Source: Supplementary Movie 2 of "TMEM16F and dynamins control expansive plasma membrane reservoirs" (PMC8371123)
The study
The authors raise calcium inside cultured mammalian cells and follow plasma membrane area and lipid scrambling by electrical recording and fluorescence imaging, testing what the lipid scramblase TMEM16F and the membrane adapter dynamin do.

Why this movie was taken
It accompanies a supplementary figure on where an externally applied dye binds at the cell surface. One cell is filmed in a single panel. The printed label reads 5 uM free Ca in, TEA in, Cs out (140 mM); the written description says 4 µM free cytoplasmic Ca, so the exact value is unsure. K7r (rhodamine-heptalysine) is a cationic peptide outside the cell that binds exposed anionic lipid such as phosphatidylserine; it is washed on and off, and '+K7r' is printed in the first and last frames. The greyscale appears inverted (darker = more signal). The dark shape at the left edge is not labelled. The printed clock runs 00:00 to 16:35, apparently min:s, over 200 frames. Cell line and scale are not given here.

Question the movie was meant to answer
Where does K7r signal appear on the cell, and how does it change over time and as the dye is added or removed?

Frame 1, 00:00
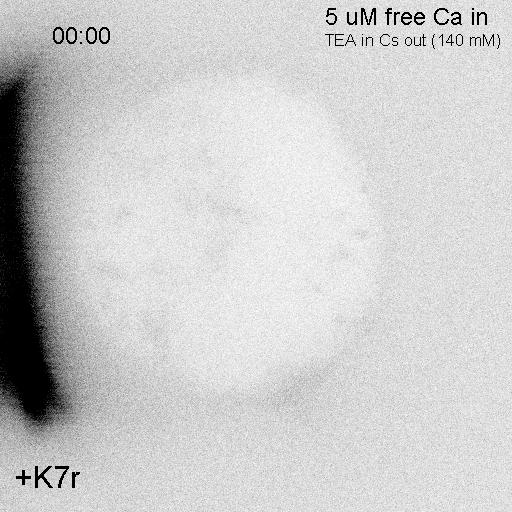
The cell keeps phosphatidylserine and other anionic lipids on the cytoplasmic side of its plasma membrane, where flippases hold them using ATP. Calcium in the micromolar range opens TMEM16F, which lets lipids move down their gradients between the two leaflets and so brings phosphatidylserine to the outside. K7r, a heptalysine peptide carrying a rhodamine, reports that arrival: its positive charges should stick to outward-facing anionic lipid, and an intact membrane should keep it out. With TEA inside and Cs outside, the ionic conditions are also controlled, so the experiment asks where binding sites appear under high internal calcium, and whether washing K7r away removes it.

At this moment the surface exposes little that K7r can bind. The peptide is in the bath, yet the rounded cell stands out mainly as a region of lower signal than its surroundings, as expected if the membrane excludes the dye. No continuous labelled rim marks the surface; only a diffuse, slightly stronger signal lies along one lower stretch of the edge, and faint specks over the cell could be weak binding or autofluorescence. The intensely labelled body against the cell is probably the glass patch pipette or dye-coated debris, so its glow makes the adjoining membrane hard to judge. Whether calcium has already reached the cytoplasm cannot be told from this frame.

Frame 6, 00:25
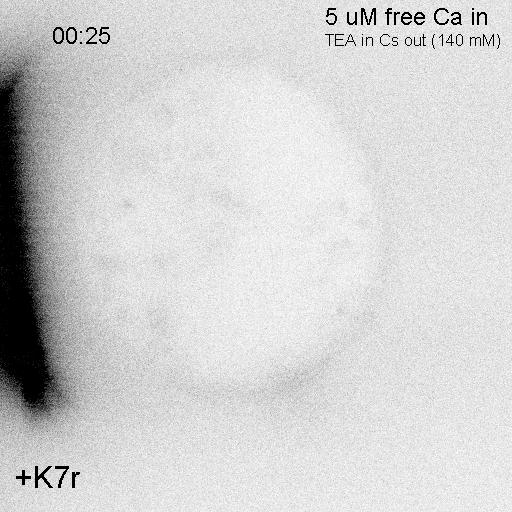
The plasma membrane still exposes few K7r binding sites after 25 s with the peptide present, so no large-scale loss of lipid asymmetry is visible yet. The cell interior remains darker in fluorescence than the bath, which means the membrane is still keeping the peptide out. The weak signal along the lower edge now looks somewhat more continuous and reaches faintly up the far side. That need not be new lipid outside: the bath itself has just begun to lose dye, most clearly in the last 5 s, and paler fluid makes the same faint rim easier to see.

The faint specks inside the cell outline show no steady gain in signal, which fits autofluorescence or a few stable binding sites better than progressive exposure. In whole-cell recordings from other cells, TMEM16F current takes minutes to develop, up to about 20 min at 3.8 µM internal calcium, apparently not because calcium diffuses in slowly (PMC8395294). A scramblase still largely closed is therefore expected this early, but the movie reports neither calcium nor channel activity.

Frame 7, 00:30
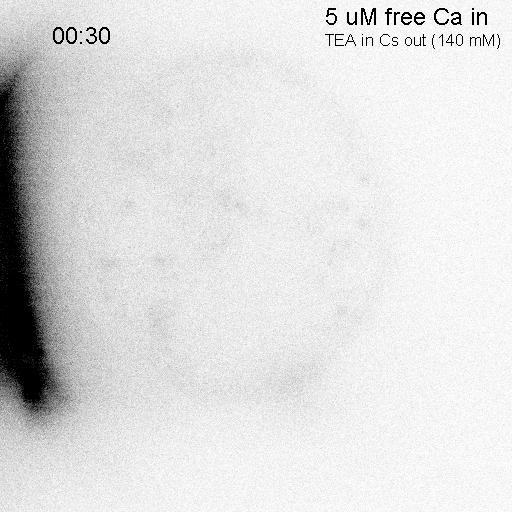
Free K7r has now left the bath: the surrounding fluid loses most of its signal within 5 s as the '+K7r' label disappears. The cell's contrast therefore reverses, and its interior is now slightly brighter in fluorescence than the fluid around it. That supports the earlier reading that the cell looked dim because its membrane excluded dye from a labelled bath. The weak remaining interior signal is probably autofluorescence plus glow from the neighbouring body, rather than dye entry, since it shows no clear rise beyond what a change in display scaling could produce.

The faint rim along the lower and far edges weakens but does not vanish, and a diffuse patch persists at the lower edge. Any K7r lost there could have been loosely bound or simply free dye beside the membrane. The patch and the interior specks survive washout, so they do not depend on free dye; autofluorescence or slowly releasing peptide could explain them. Scrambling cannot be judged until K7r returns.

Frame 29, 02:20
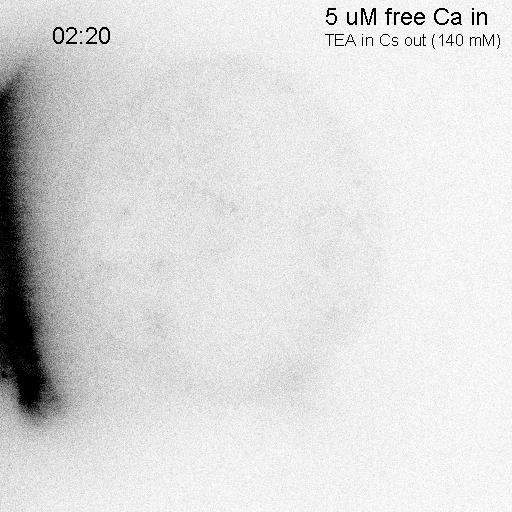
The cell still shows no large-scale scrambling: K7r came back for a second test, and the plasma membrane bound only a little. With the peptide present at 01:25, the bath again outshines the cell interior, so the membrane is still intact enough to exclude it. A thin, faint rim follows the far and upper edges as well as the lower stretch, somewhat more continuous than in the first exposure. By 01:45 the bath signal has already dropped although the label remains, and the rim is still just visible; by 02:00 it has faded further, and at 02:20 it is barely there.

Low-level binding that largely reverses fits the cationic peptide loosely held by fixed negative charge, perhaps sialic acids or a little anionic lipid. Massive phosphatidylserine exposure should give a much stronger rim. TMEM16F is therefore probably still mostly inactive, or calcium has not risen enough. The lower patch and interior specks do not accumulate dye across the cycle, which favours autofluorescence.

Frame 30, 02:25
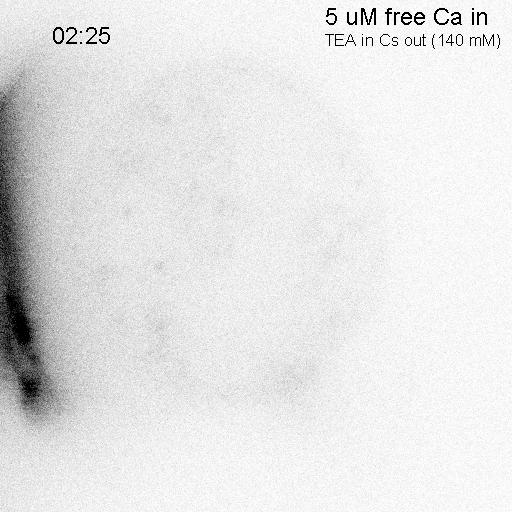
The plasma membrane shows no new K7r binding over these 5 s. With the peptide still absent, the cell keeps only a barely visible rim, its lower patch and a few interior specks, so there is still no sign of extensive phosphatidylserine exposure. Without dye in the bath, though, newly exposed lipid would go unreported, so this frame cannot show whether TMEM16F is opening.

The clear change is in the neighbouring body, which loses much of its signal and resolves into narrow strands with two stronger spots near its lower end. If it is the glass pipette, K7r adsorbed to its negatively charged surface may be washing off, but so abrupt a drop could equally come from a shift in focus or position. The nearby part of the cell dims with it, which supports the earlier view that some interior signal was glow from that body. The specks and lower patch persist, so they are not simply that glow.

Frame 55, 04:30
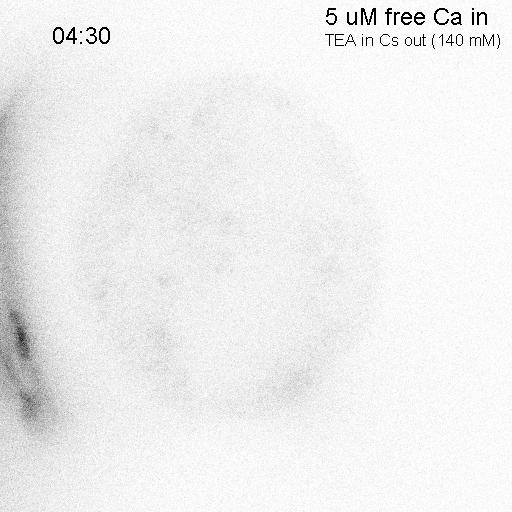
The cell passes a third K7r test without lasting, large-scale exposure of anionic lipid. With the peptide back at 03:05 and 03:30, the bath again outshines the interior, so the membrane still excludes dye. A faint, diffuse band gathers along the far and lower edges, clearer at 03:30, but by 03:50 the free dye is gone and the band has largely gone with it. Such quick release again suits weak electrostatic binding, and the band is no convincing step up from the second test. TMEM16F therefore probably remains mostly closed, though whether calcium has reached it is still unknown.

At 04:30 the cell keeps its lower patch and interior specks without clear gain, still favouring autofluorescence. The neighbouring body dims further despite renewed dye, so it is not steadily accumulating K7r; washout, bleaching or focus could explain this. Its reduced glow reveals a gap beside the cell, correcting the earlier impression of contact and weakening, without excluding, the pipette reading.

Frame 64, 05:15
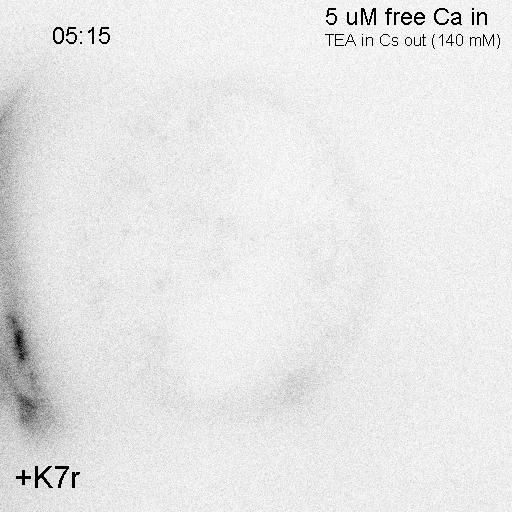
The plasma membrane begins a fourth K7r test still without large-scale exposure of anionic lipid. As the peptide returns at 05:15, the bath rises above much of the cell interior, so the membrane still keeps most dye out. A thin, faint rim appears at once along the upper, far and lower edges. It is slightly stronger than both bath and interior, so dye exclusion alone cannot explain it; some peptide is probably binding the surface. Its appearance within about 5 s of dye arrival fits fast electrostatic attachment to sites already present, and it is no clear step up from earlier tests.

During the preceding dye-free period, the interior specks and lower patch stay about the same, again favouring autofluorescence. The neighbouring body slowly dims, then its two spots recover by 05:10, before the bath visibly brightens. That timing suggests focus or movement, or dye reaching it first, and says little about TMEM16F, which probably remains mostly closed.

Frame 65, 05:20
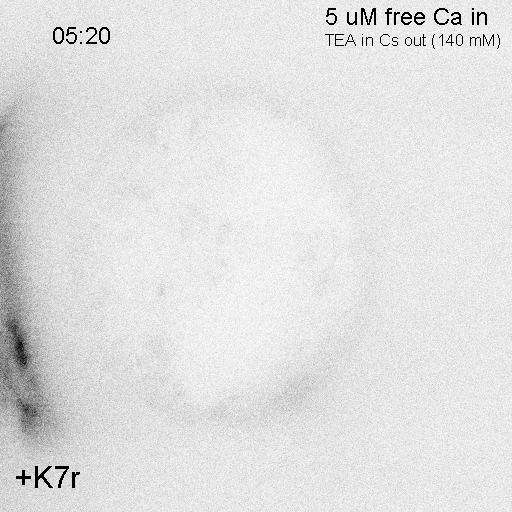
The membrane keeps excluding K7r while free peptide builds up around the cell: the bath gains signal over these 5 s, whereas the interior stays low and now stands out as the dimmest region. Surface binding does not keep pace. The rim is still visible along the upper edge and most clearly along the lower edge, but on the far side it nearly merges into the brighter bath. Strong phosphatidylserine exposure should make the rim pull away from the bath as more dye arrives, so a few weak sites, perhaps already near equilibrium with the peptide, fit better. TMEM16F is therefore probably still mostly closed.

An interior speck and the neighbouring body's spots shift slightly in the same direction, so the two probably move together, through solution flow or stage drift. That favours movement over dye uptake for small changes in their sharpness; the specks again show no accumulation of K7r.

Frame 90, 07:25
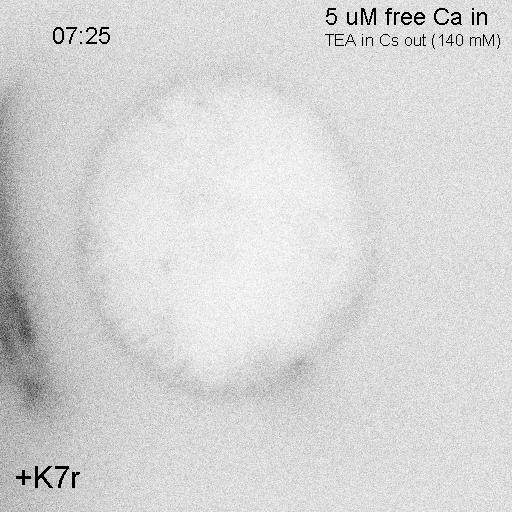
The plasma membrane now shows bound K7r around its whole circumference, though still weakly. Over two minutes of continuous dye, the side facing the neighbouring body, which had no distinct rim at 05:20, gradually acquires one, and by 06:45 the ring is nearly complete. The interior stays the dimmest region, so the membrane still excludes the peptide. Free dye in the bath meanwhile rises by about 60%, and along the far, upper and lower sides the rim's excess grows roughly in proportion, staying near a quarter of the free-dye signal on the far and upper sides. A roughly constant set of weak sites meeting more peptide therefore explains most of the gain, and there is no clear sign of new anionic lipid or of TMEM16F opening there. Only the near-side rim outpaces the dye, and it also emerges as glow from the neighbouring body fades. The ring does not enlarge, as it would if focus were drifting toward the cell's equator. Massive scrambling is still absent.

A small bright spot appears at the lower edge by 05:40, persists to 06:45 and then fades; a weaker one is visible farther along that edge at 07:25. These could be membrane folds or adherent particles passing through focus, or small patches of concentrated anionic lipid that disperse sideways into the surrounding membrane.

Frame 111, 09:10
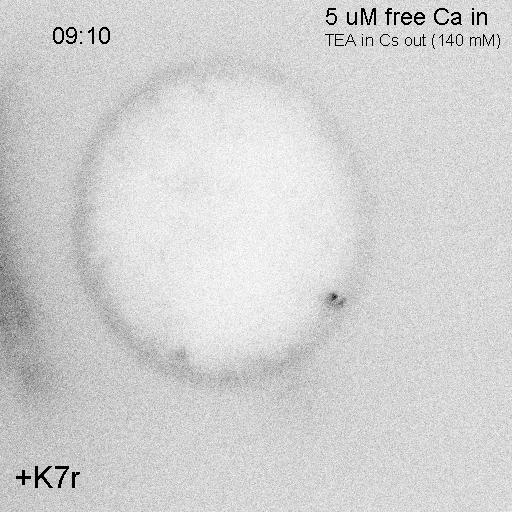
The plasma membrane still binds K7r weakly, but over these 105 s its rim becomes smoother and clearer, especially on the side facing the neighbouring body. The interior remains the dimmest region, so the membrane still excludes the peptide. Free dye rises by a further quarter, and along the far and upper sides the rim grows only in step with it, so those stretches have gained no binding capacity that can be shown. The lower and near sides gain somewhat more than the dye does, which could be a little anionic lipid reaching the outside there, although the neighbouring body blurs at the same time and its glow recedes from the near side. The ring stays the same size or narrows slightly, so drift toward the cell's equator does not explain the sharper rim. Massive scrambling is still absent.

Two compact sites arise abruptly: one just inside the lower rim at 08:30, weakening by 09:10, and another at the lower far edge, a small point at 09:00 that is strong and apparently double at 09:10. They could be dye-coated particles, membrane folds or K7r-bearing membrane being internalized; position alone cannot establish endocytosis. The lower patch now leaves a faint haze outside the rim, weakening the earlier view that it was cellular autofluorescence and suggesting out-of-focus material beside or beneath the cell.

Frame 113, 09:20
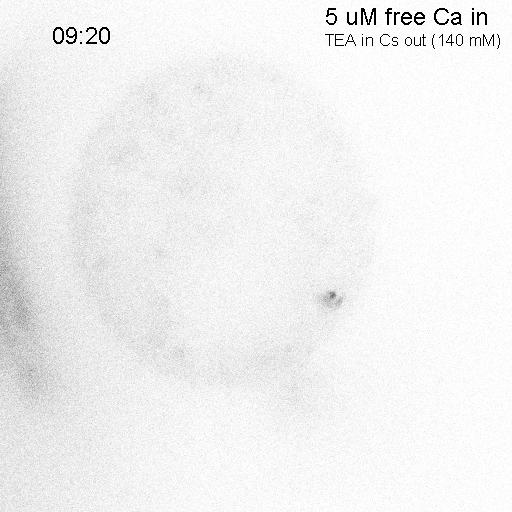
The plasma membrane gives up nearly all its bound K7r within seconds of washout. At 09:15 the fluid is caught in mid-clearing: dye is still present beside the upper part of the cell and almost gone beside the lower part, on both sides alike, as expected if the bath empties while the image is being scanned, so the direction of flow cannot be read from it. The lower rim still stands out against cleared fluid, showing that it held bound peptide and was not merely an edge of the labelled bath; by 09:20 only a faint, diffuse trace remains. The binding seen during continuous dye is therefore largely reversible. Fast release alone cannot identify the sites, however: heptalysine binds electrostatically, so it could leave phosphatidylserine quickly too, and my earlier notes leaned too heavily on reversibility.

The double spot inside the lower far edge keeps about two-thirds of its contrast after the free dye has gone, so it releases peptide more slowly than the rim or is itself fluorescent. A dye-coated particle, a membrane fold or an endocytic vesicle would all fit. Its slight shift is shared with another speck, so it gives no evidence of inward transport.

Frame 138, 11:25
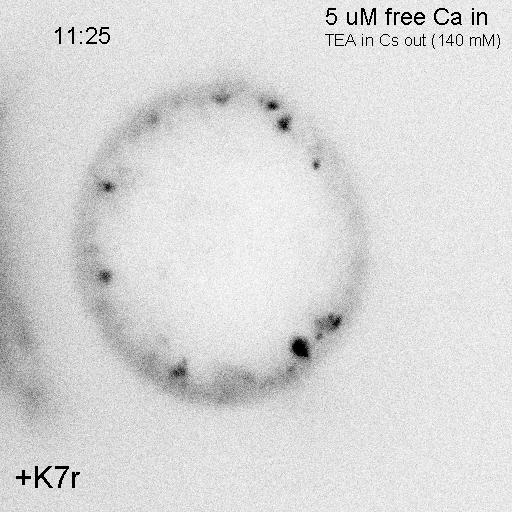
The cell surface now binds K7r far more strongly than in any earlier test, both around its whole rim and at discrete sites. During the dye-free period the double spot fades to a weak trace: it loses more than half its contrast by 09:40 and is fainter still at 10:00, so it releases peptide over tens of seconds where the rim took a few. That suggests tighter binding or a restricted path to the bath, though bleaching or movement could contribute.

When dye returns, the rim strengthens four- to sevenfold between 10:20 and 11:25 while free dye rises only about 15% and stays near half its 09:10 level. More peptide in the bath cannot explain that, so binding sites are accumulating outside, probably anionic lipid delivered by TMEM16F. Faint spots just inside the rim at 10:20 intensify nearly in place, including a cluster at the old double-spot site and the lower-edge site first seen at 08:30; others join later, one on the upper near side becoming strong by 11:25. Recurrence at old positions favours surface-connected invaginations over settling particles; endocytic vesicles remain possible, and the next washout should help decide. The ring is also about 6 to 8% narrower than at 09:10, so the cell has shrunk a little or the focal plane has left its equator, which could broaden the rim and reveal more surface. The dim interior shows the membrane still excludes dye.

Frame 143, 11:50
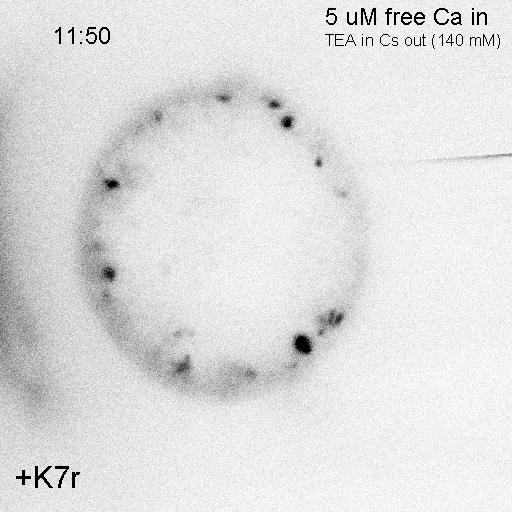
The cell keeps loading K7r into its rim and into discrete sites at its edge until, at the end of the interval, the dye starts to leave. Through 11:45 the rim gains a little more all round, and the established spots hold their positions apart from a shared drift, those facing the neighbouring body strengthening. Faint new ones appear on the far side and, as a short streak, deeper inside the lower edge; a diffuse round patch also comes up beside the upper near-side spot. Filling in place again favours surface-connected invaginations, though the inner streak and round patch could also be membrane coming into focus or internalized.

At 11:50 the bath is caught clearing despite the remaining label, further along beside the lower part of the cell than the upper, probably because the image is scanned while the dye leaves. The far and lower rim pales with it, while the strongest spots stay intense. The rim therefore exchanges freely with the bath, and the spots release more slowly, as restricted access or denser binding would predict. The cluster beside the largest spot may already be weakening, but one frame of washout cannot separate open pockets from sealed vesicles. The interior remains largely unlabelled, so the membrane is still intact.

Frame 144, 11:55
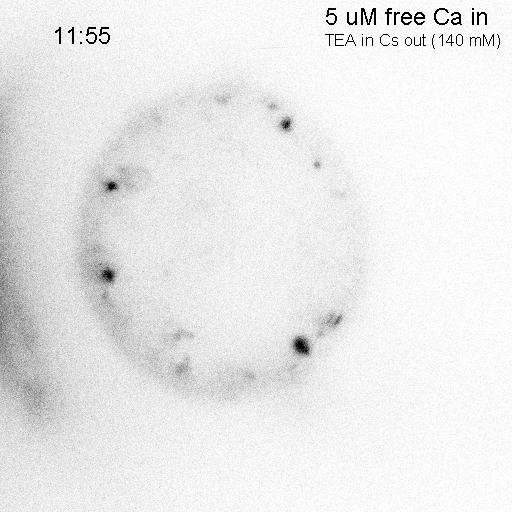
The cell loses K7r from its surface sites at unequal rates as the peptide clears from the bath and the label disappears. The rim pales further around the whole cell, and several small spots along the upper edge nearly vanish within 5 s. The cluster beside the largest spot also weakens, so those sites are probably still open to the bath. The largest spot and the two facing the neighbouring body stay intense but look smaller or less solid. They too may be emptying, through narrower necks or from a larger store of bound dye; the largest may have been saturated on the display, hiding some early loss.

The inner streak near the lower edge changes least, which would suit a deeper or sealed compartment, though it is too faint to be sure. The spots shift only slightly, together, so there is no evidence of inward transport. Unequal fading across one cell argues against bleaching alone, but local focus changes could contribute. Surface-connected invaginations remain the better explanation for most spots.

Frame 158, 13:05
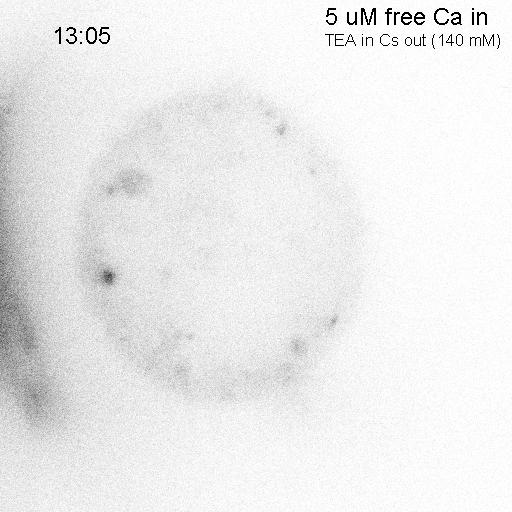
Most of the cell's loaded sites empty during this dye-free period, so they were mainly open to the bath rather than sealed endocytic vesicles. The largest spot fades sharply by 12:05 and, like those at the upper far edge, is only a weak residue by about 12:20, changing little afterwards. The upper near-side spot drains more slowly, losing about half of its remaining contrast between 12:20 and 13:05. Release over tens of seconds, slower than from the rim, fits K7r leaving narrow-mouthed invaginations or unbinding from densely packed anionic sites.

One spot facing the neighbouring body holds out: it stays intense at 12:05, dims by 12:40 and then remains nearly steady, still with more than half its contrast. A tighter neck, stronger binding or partial sealing could explain this. Size does not, since the largest spot emptied sooner; nor does sheltering from flow alone, since the other spot on that side emptied. The inner streak also fades, weakening my suggestion that it was sealed. The diffuse round patch near the upper spot behaves differently again: it came up during the last dye period and then keeps its signal through the washout. It could be an internal compartment that took up peptide and retains it, or an autofluorescent organelle that moved into focus.

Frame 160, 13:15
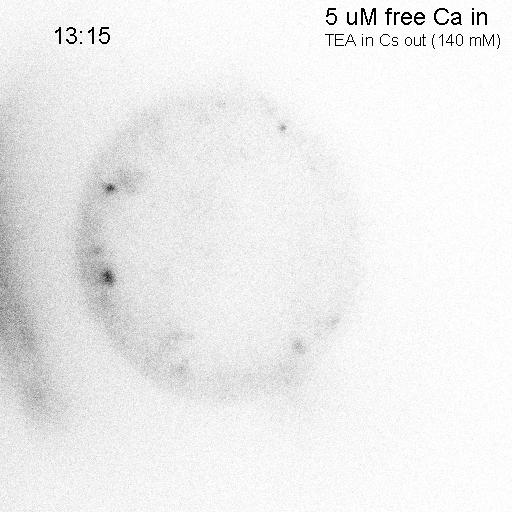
The cell briefly binds K7r along the side facing the neighbouring body, although no dye is labelled as present. At 13:10 that rim strengthens sharply, grading to almost nothing on the far side, and by 13:15 most of it has gone. A small pulse of peptide probably reached this side first, perhaps from a solution switch or released by the neighbouring body. Regional scrambling is less likely, since it should not reverse within 5 s. The rim clearly outshines the nearby fluid, so the membrane concentrates peptide from little free dye.

The upper near-side spot, nearly empty before, refills within 5 s and stays strong as the rim fades, and a weaker site reappears beside the holdout. Fast refilling at an old position with delayed release supports pockets still open to the bath. Sharper focus may contribute, as the far upper spot tightens and the diffuse patch fades. The holdout looks slightly elongated but shows no clear gain, so whether it is sealed remains unsettled.

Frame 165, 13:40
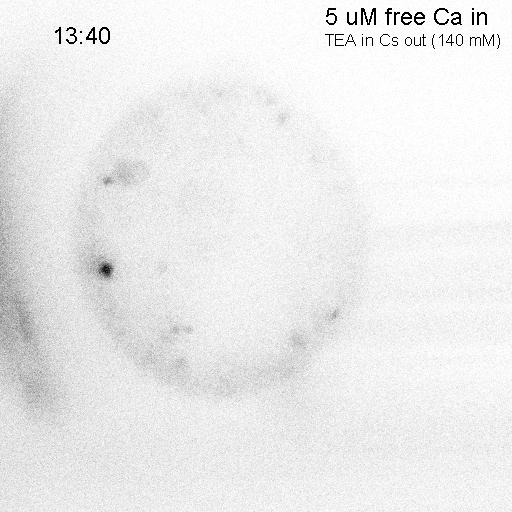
The cell gives back the peptide it took up in the brief pulse, again at two rates. The weak site beside the holdout is gone by 13:20, and the near-side rim fades to a faint haze. The upper near-side spot drains more slowly, still keeping about half of its contrast at 13:40, so it is probably open to the bath through a restricted path or holds peptide more tightly.

The holdout behaves differently: it stays intense and becomes rounder and slightly stronger by 13:25, with no visible dye around it. Focus could explain that gain, since the inner streak resolves into two points and strengthens a little without fresh peptide. Its retention favours tight binding or a sealed compartment, perhaps an endocytic vesicle, but does not prove either.

At 13:40, dye is returning: streaks of signal appear in the fluid beyond the far side and the fluid below the cell is already clearly labelled, while that beside its upper part is not, as expected if K7r arrives while the image is scanned. The far rim has not clearly responded yet.

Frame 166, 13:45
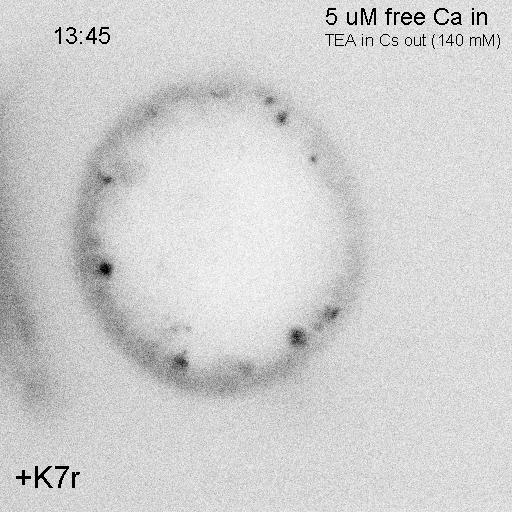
The cell reloads its surface with K7r within about 5 s of the peptide's return. A broad rim forms around the whole circumference, stronger on the near and lower sides, while the interior still excludes dye. This immediate rim is clearly stronger than the one at 05:15, even relative to the dye supplied, consistent with more anionic lipid now facing outward, perhaps through TMEM16F activity. It is no further gain, however: along the far, upper and lower sides it lies about a quarter below its 11:45 level although the bath holds about half as much dye again, so binding may not yet have equilibrated, or some sites have been lost since.

Discrete sites also refill where residues had remained: the largest spot and its far-side neighbour, the upper far pair, and one on the lower edge. This strongly supports persistent pockets open to the bath. Their fast loading weakens my earlier idea that they filled slowly through narrow necks; the gradual rise up to 11:25 more probably reflected sites forming or gaining binding capacity, and slow release suggests tight or dense binding.

The inner pair of points and diffuse patch gain little, as compartments cut off from the bath would. The holdout changes little, but it may already be near display saturation, so sealing remains unproven.

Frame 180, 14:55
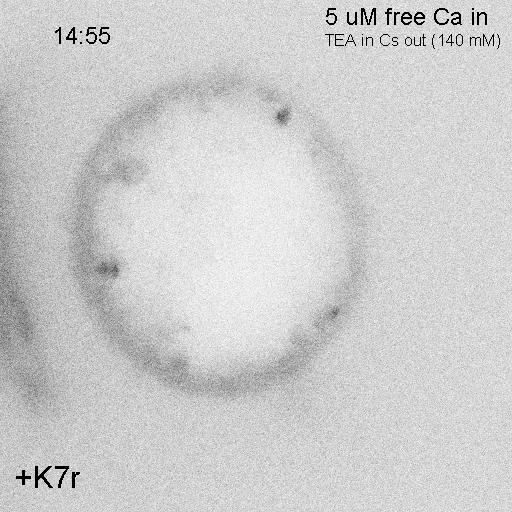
The cell's rim weakens and its discrete K7r sites rise and fall one after another, even though peptide remains in the bath. From 13:45 to 14:55 the rim loses between a sixth and a third of its excess while free dye stays level or rises, so the outer face is not gaining binding sites here and may be losing some. By 13:55 the largest spot is almost gone, whereas the upper near-side spot and the holdout flare; the former fades by 14:10. The inner pair then strengthens, and one of its points becomes intense by 14:30 before dimming to a trace by 14:45. Meanwhile the holdout dims and breaks into smaller points.

These gains correct my view that the inner pair was cut off from the bath, and make a sealed, saturated holdout unlikely. Loss without washout suggests that sites lose binding capacity, that pockets flatten back into the surface, or that anionic lipid concentrated at a site spreads sideways through the membrane; sealing alone should trap dye. Spreading should brighten the rim, and the rim pales, so it is not enough by itself. Focus drift or bleaching may contribute, but staggered flares nearly in place are hard to explain by either alone. The dim interior shows that the membrane still excludes K7r.

